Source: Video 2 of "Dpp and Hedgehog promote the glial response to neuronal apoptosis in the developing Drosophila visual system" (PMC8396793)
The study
The authors genetically kill cells in the retinal region of Drosophila larval eye imaginal discs, then examine the number, position, division and shape of the glial cells, and test which signalling pathways are involved.

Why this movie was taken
It is listed as the undamaged control (UAS-GFP Mz97-Gal4), to be compared with movies of discs in which retinal cells were killed with reaper. Mz97-Gal4 drives GFP in wrapping glia, the glia that enwrap photoreceptor axons, so the white signal is GFP in these cells; other cells are unlabelled. Confocal time-lapse of a cultured disc, single greyscale panel. The printed clock runs from 0 to 140 min over 15 frames, so about 10 min apart if evenly spaced; the legend says 160 min. Scale bar 50 µm. The file order and caption say control, but the text elsewhere cites Video 2 as if it were a damaged disc, so the condition is not fully certain. Orientation is not stated.

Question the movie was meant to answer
What do the shape, extensions and position of wrapping glia do over time in an eye disc without induced cell death?

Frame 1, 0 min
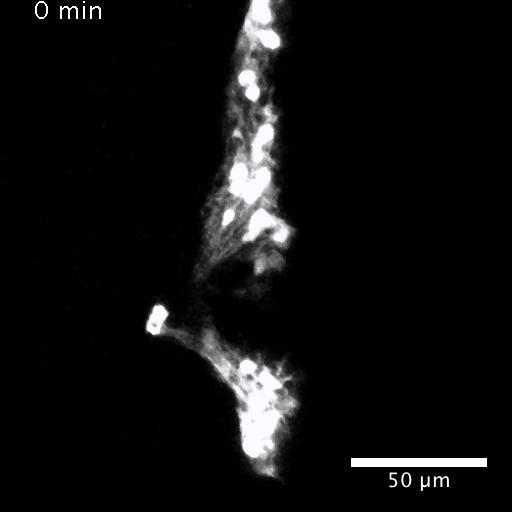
Wrapping glia are the innermost glia of the developing fly eye. In the larval disc, photoreceptor axons run basally toward the optic stalk and on to the brain. Earlier work shows that glia enter the disc through the stalk, and that those meeting axons differentiate into wrapping glia, whose long processes ensheathe the axon bundles (PMC7595039). Mz97-driven GFP fills these cells here; axons, retinal epithelium and other glia are unlabelled. Dying retinal cells could alter glial shape or position, so this movie, listed as the undamaged control, should show how much wrapping glia move anyway, though its condition is not fully certain.

At the start the glia are already differentiated and arranged in two groups: a loose column over about 100 µm and a denser cluster, with a sparsely labelled gap between. Compact, bright cell bodies sit among dimmer, striated processes, as expected of glia stretched along axon fascicles. Processes from both groups point to the same side, probably toward the stalk, where one isolated bright body connects to the cluster by a thin strand; the column's visible processes stop well short of it, by very roughly 15 to 25 µm. I call this body the isolated cell, but it covers nearly twice the area of a nearby soma, so it could be several cells or a bundle of processes turning out of the plane. On the opposite side the cluster bears short, spiky protrusions, possibly exploratory, but one frame cannot show whether they move. Saturation hides individual cell borders in the cluster.

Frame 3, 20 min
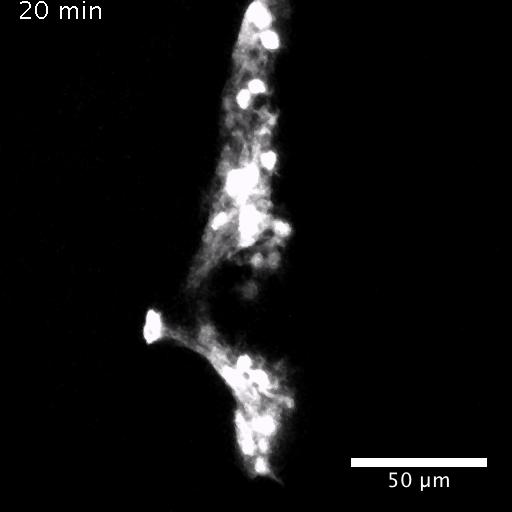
The wrapping glia shift their cell bodies while the scaffold of long processes broadly persists, probably by moving the soma along axon tracts they already enwrap. In the column, two touching cell bodies appear to swap their relative positions, coming side by side by 10 min, although two similar cells cannot be told apart with certainty at this interval. Further along, bodies at one edge move toward the gap and merge visually with their neighbours, displaced by up to about 10 µm in 20 min, though saturation makes individual identities uncertain. The bodies nearest the column's far end stay almost still, so drift of the whole disc cannot explain all of this, although local tissue deformation or focus change could contribute.

In the dense cluster, separate cell bodies become distinguishable as the labelled mass dims, most strongly in the half far from the strand, where the saturated area falls by more than half. The bodies are therefore probably spreading or leaving the focal plane rather than only rearranging. The cluster's short spikes become less distinct while a thicker extension appears on that side, which supports motile, perhaps exploratory protrusions. The isolated cell keeps its strand while tilting and shifting by 2 to 3 µm. No clear division or fragmentation is visible; the paired cells were already two at the start.

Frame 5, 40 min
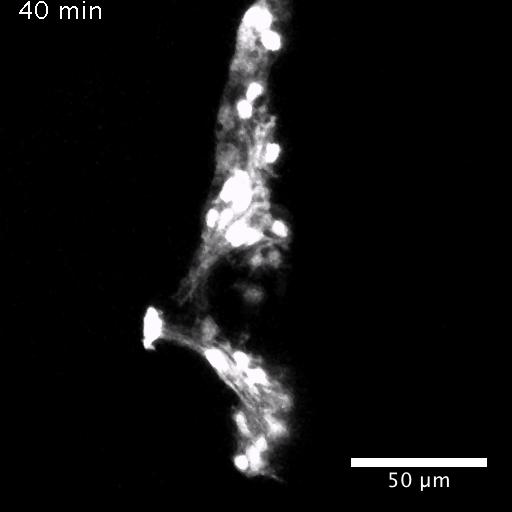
Wrapping glia continue to relocate their cell bodies, but not all in the same direction, and the cluster begins to come apart. Its middle empties: bright glial area there falls to about a third between 20 and 40 min, leaving one set of somata along the strand and another at the far end, with faint striated processes still running between them. Because bodies blur and dim as they go, a change in depth is likelier than death, though some may also have moved. Among those near the strand, an elongated soma separates from the saturated group and lies nearly 10 µm closer to the isolated cell, mostly after 30 min. This looks like the soma travelling through its own process along an axon bundle, probably toward the stalk; in other cultured eye discs, Mz97-positive nuclei migrate up and down along axons (PMC5042436).

In the column, one of the paired cells advances about 3 to 4 µm toward the gap by 30 min, then its partner begins to follow. Nearby, an edge cell moves about 3 µm the opposite way, so neither common drift nor uniform stretching of the tissue explains both. The column's processes now reach several micrometres closer to the isolated cell as fine strands; they may be extending or coming into focus. One side body now appears as two, but saturation prevents distinguishing division from separation of neighbours.

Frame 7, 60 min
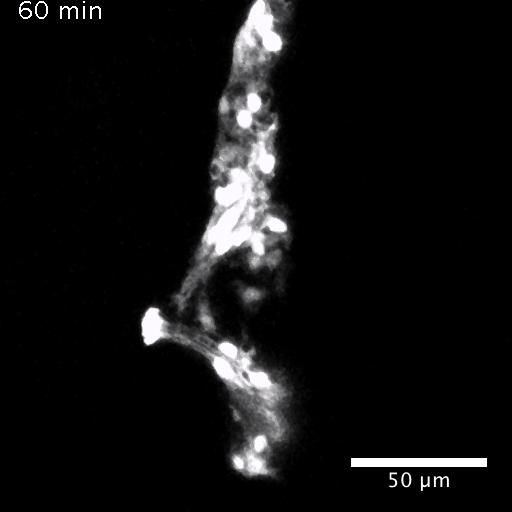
Wrapping glia can move their somata in opposite directions along the same axon tract, so the traffic is not one-way toward the presumed stalk. In the cluster, one soma advances about 6 µm toward the strand by 50 min and then pauses, while its elongated neighbour slips back about 4 µm and the isolated cell hardly moves. The neighbour's earlier advance was therefore not sustained. The somata probably shuttle within processes that stay anchored to axons, now resolved as parallel fibres in the strand.

In the column, the paired cells travel together toward the gap at about 2 µm per 10 min. A nearby edge cell moves little until 50 min, then shifts the same way, so local tissue movement may contribute. The crowded glia near the gap now appear as elongated, aligned streaks, the column's processes come within about 3 to 5 µm of the isolated cell, and a faint cell in the gap stretches toward the column.

Two bodies in the cluster's middle fade without visible fragments, more likely leaving the focal plane than dying. This completes the split of the cluster: the strand somata and a small far-end group are now separated by a dim stretch of about 15 µm.

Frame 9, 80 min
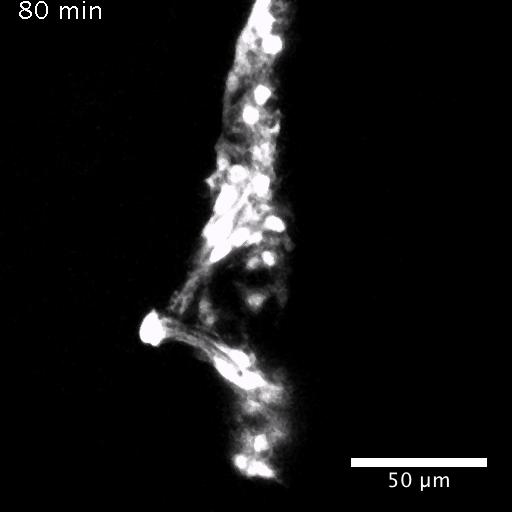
The wrapping glia reverse direction individually, so their somata seem to shuttle back and forth rather than migrate steadily. The column's paired cells, heading toward the gap earlier, turn back: the leading order persists, but the one farther from the gap creeps gapward until 70 min, then retreats about 4 to 5 µm, widening their separation, while its partner moves less. A dim neighbour at the opposite edge goes the same way, mostly after 70 min. Meanwhile the bright edge cell moves about 8 µm toward the gap, which weakens my earlier suggestion that shared tissue movement drives it along with the pair.

In the cluster, the soma that had advanced along the strand slips back about 4 µm and elongates against its neighbours, while the fibres stay continuous with the nearly stationary isolated cell. This fits somata moving within anchored processes, probably driven by the glial cytoskeleton. A small pointed protrusion persists at the column's edge. At the gap's margin, a bright soma attached to the crowded glia at 60 min appears separate by 70 min and lies about 4 µm farther into the gap, although a dim neighbour entering focus could look similar. No division or fragmentation is evident.

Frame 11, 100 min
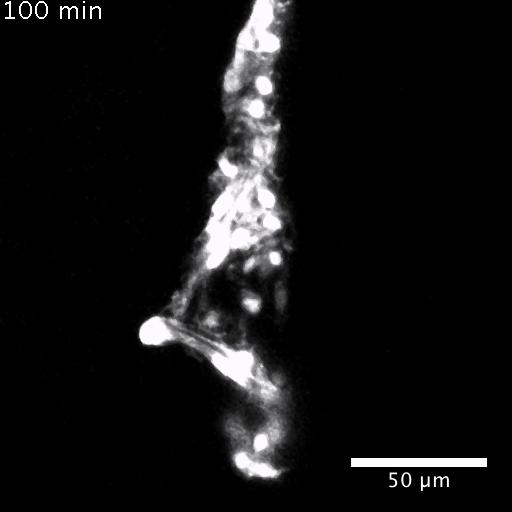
The wrapping glia keep moving their somata independently, now in opposite directions within a few cell lengths, which argues further against tissue drift. The column's paired cells keep retreating from the gap by about 2 to 3 µm, mostly before 90 min, while the bright edge cell goes on gapward about 5 µm at a fairly steady pace. Another soma shifts about 4 µm toward the opposite margin and elongates there as the small pointed protrusion becomes blunt, so that protrusion was temporary.

In the cluster, the elongated soma withdraws its rear end by several micrometres, leaving striated processes behind it, and the two somata pack into one saturated block. Cytoplasm probably flows forward within a process that stays attached to axons. The column's fine processes, 1 to 3 µm short of the isolated cell and its strand at 80 min, join them as continuous GFP signal from 90 min, with a small ring-shaped profile beside the junction; true membrane contact is unresolved. The isolated cell stays within about 1 µm but loses its pointed edge and bulges into the strand. Its bright area has roughly doubled since the start and is now more than twice that of a single soma, which favours several cells or a process bundle coming into the plane over one cell growing. The faint gap cell that had stretched toward the column now looks compact, suggesting retraction, though focus could contribute. No division or fragmentation is clear.

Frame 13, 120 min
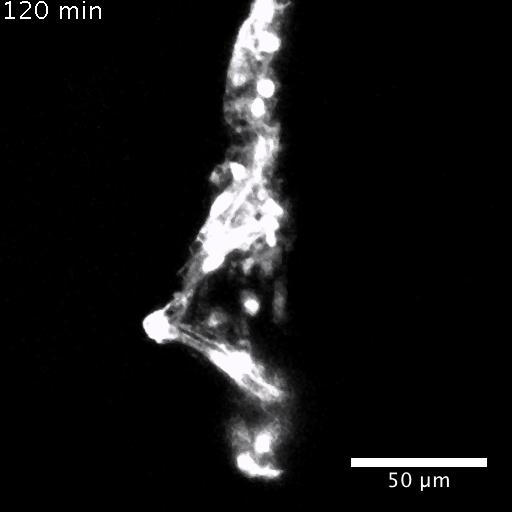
The wrapping glia keep reversing direction, and now some somata converge. An edge soma near the gap narrows to a point facing the column by 110 min, then apparently moves about 8 µm away from the gap, faster in the second half, to stack against two somata there. The leading point suggests an active pull along a process, although fading of one cell and stretching of its neighbour could look similar.

The soma that had moved to the opposite margin comes back inward by about 4 µm, leaving a dim neighbour behind. The column's paired cells stop retreating, with little net movement. In the cluster, the packed block tapers into bright streaks at its rear, as if cytoplasm were flowing back along the fibres.

The isolated cell shifts about 2 to 3 µm toward the column, mostly after 110 min. Its junction with the column's processes persists and broadens, so it may link both fascicles and be drawn toward the column, but direct contact is unresolved. No division or fragmentation is clear.

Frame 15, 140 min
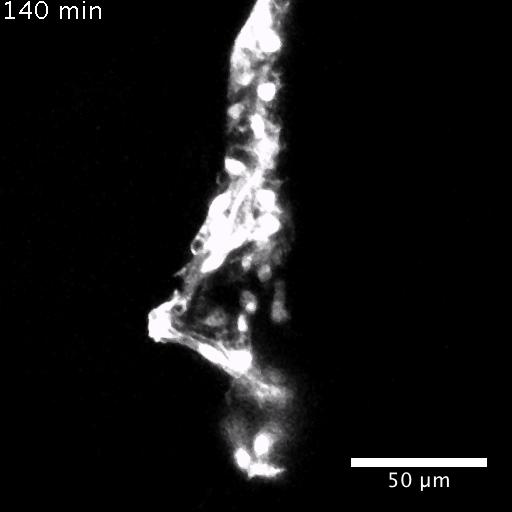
The wrapping glia still shuttle individually at the end of the movie. In the column, the paired cell nearer the gap elongates and resumes gapward travel by about 6 µm, almost all after 130 min, while its partner moves only about 1 µm. The somata stacked at the edge rearrange into two rounded bodies. In the cluster, one soma pushes an elongated end about 4 µm back along the strand as the packed block separates into two. The rear streaks dim, so the backward flow I suggested earlier was brief or partly a focus effect.

The isolated cell shifts about 2 µm inward and flattens, perhaps under tension from both fascicles. Ring-shaped glial profiles beside it and at the column's edge become clearer; they may enclose unlabelled cells or axons, or be vacuoles. A body that appears in the gap at 130 min may have entered focus.

Overall, somata and small protrusions change repeatedly while the column and the strand persist. The dense cluster does not persist as one group: its middle emptied by 60 min, leaving strand somata and a separate far-end group. GFP over the column rose by more than half while the cluster dimmed, which fits a slow tilt or change of focus better than loss of cells, although rising expression could add to it. No division or fragmentation is clear, as expected of wrapping glia, which are reported not to divide (PMC7595039). If this is the undamaged control, such motility needs no induced death.

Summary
Wrapping glia in the fly eye disc ensheathe photoreceptor axons with long processes, and here their cell bodies shift repeatedly while the column and strand of processes persist. At 0 min, Mz97-driven GFP shows a column and a dense cluster whose processes point toward an isolated bright body, probably near the optic stalk. Between 0 and 60 min the cluster's middle emptied, leaving somata along the strand and a separate far-end group, probably by focus change. By 40 min, paired column somata had advanced toward the gap and an elongated cluster soma lay along the strand. Between 60 and 100 min, somata reversed individually: the pair retreated while a nearby edge soma went on gapward, and the cluster soma slipped back to pack against its neighbour. By 140 min, one paired soma had resumed its advance and the packed block had separated. Fine column processes approached the isolated body from the start and joined it and its strand as continuous signal from 90 min. Somata probably travel inside processes anchored to axons, as Mz97-positive nuclei do in other cultured eye discs (PMC5042436), though axons are unlabelled here. I saw no clear division or fragmentation; wrapping glia are reported not to divide (PMC7595039).

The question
This movie answers the question partly. Wrapping glia keep the column and the strand for 140 min, but their somata move individually by several micrometres, in both directions, with reversals (40, 80, 100 and 140 min). Their shapes alternate between rounded and elongated, small protrusions come and go (80 to 100 min), and fine processes close the distance to the isolated body (0 to 90 min). I saw no sustained migration of the whole population; elsewhere most Mz97-positive nuclei drift posteriorly over about 11 h (PMC5042436), which this movie is too short to test. The damaged-disc movie shows distinct branched processes, up to about 15 µm at its start; no comparable branched processes are visible here, which agrees with the control listing, but one disc of each cannot establish a difference. The uncertain condition, saturated signal, roughly 10 min intervals and opposite brightness trends in column (up by more than half) and cluster (down) limit tracking; process growth could partly be focus or brightening.

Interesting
1. Wrapping-glia somata reverse along apparently persistent processes (40 to 140 min). They may be adjusting spacing along axons. I am fairly confident of the movement, less of the mechanism. Sparse membrane and nuclear labels, axon labelling, fast z-stacks and acute myosin or microtubule inhibition would test it.

2. The isolated body sits where both fascicles converge, roughly doubles in bright area by 100 min to more than twice a single soma, and changes from elongated to rounded, then flattened (40, 100, 140 min). It may be several cells or the process bundle turning into the stalk rather than one cell, and may bear tension from both fascicles. I am confident of the shape change, unsure of identity, true growth and contact. A nuclear label and z-stacks could settle identity, two-colour single-cell labelling contact, and laser cutting of the strand tension.

3. Ring-shaped glial profiles, seen beside the isolated body from about 90 min, are clearest there and at the column edge at 140 min. They could be wrapped axons, engulfed cells, vacuoles or culture stress. My confidence in any one is low. Axon and membrane markers, a lysosomal dye, a caspase reporter and comparison with freshly fixed discs would separate these.

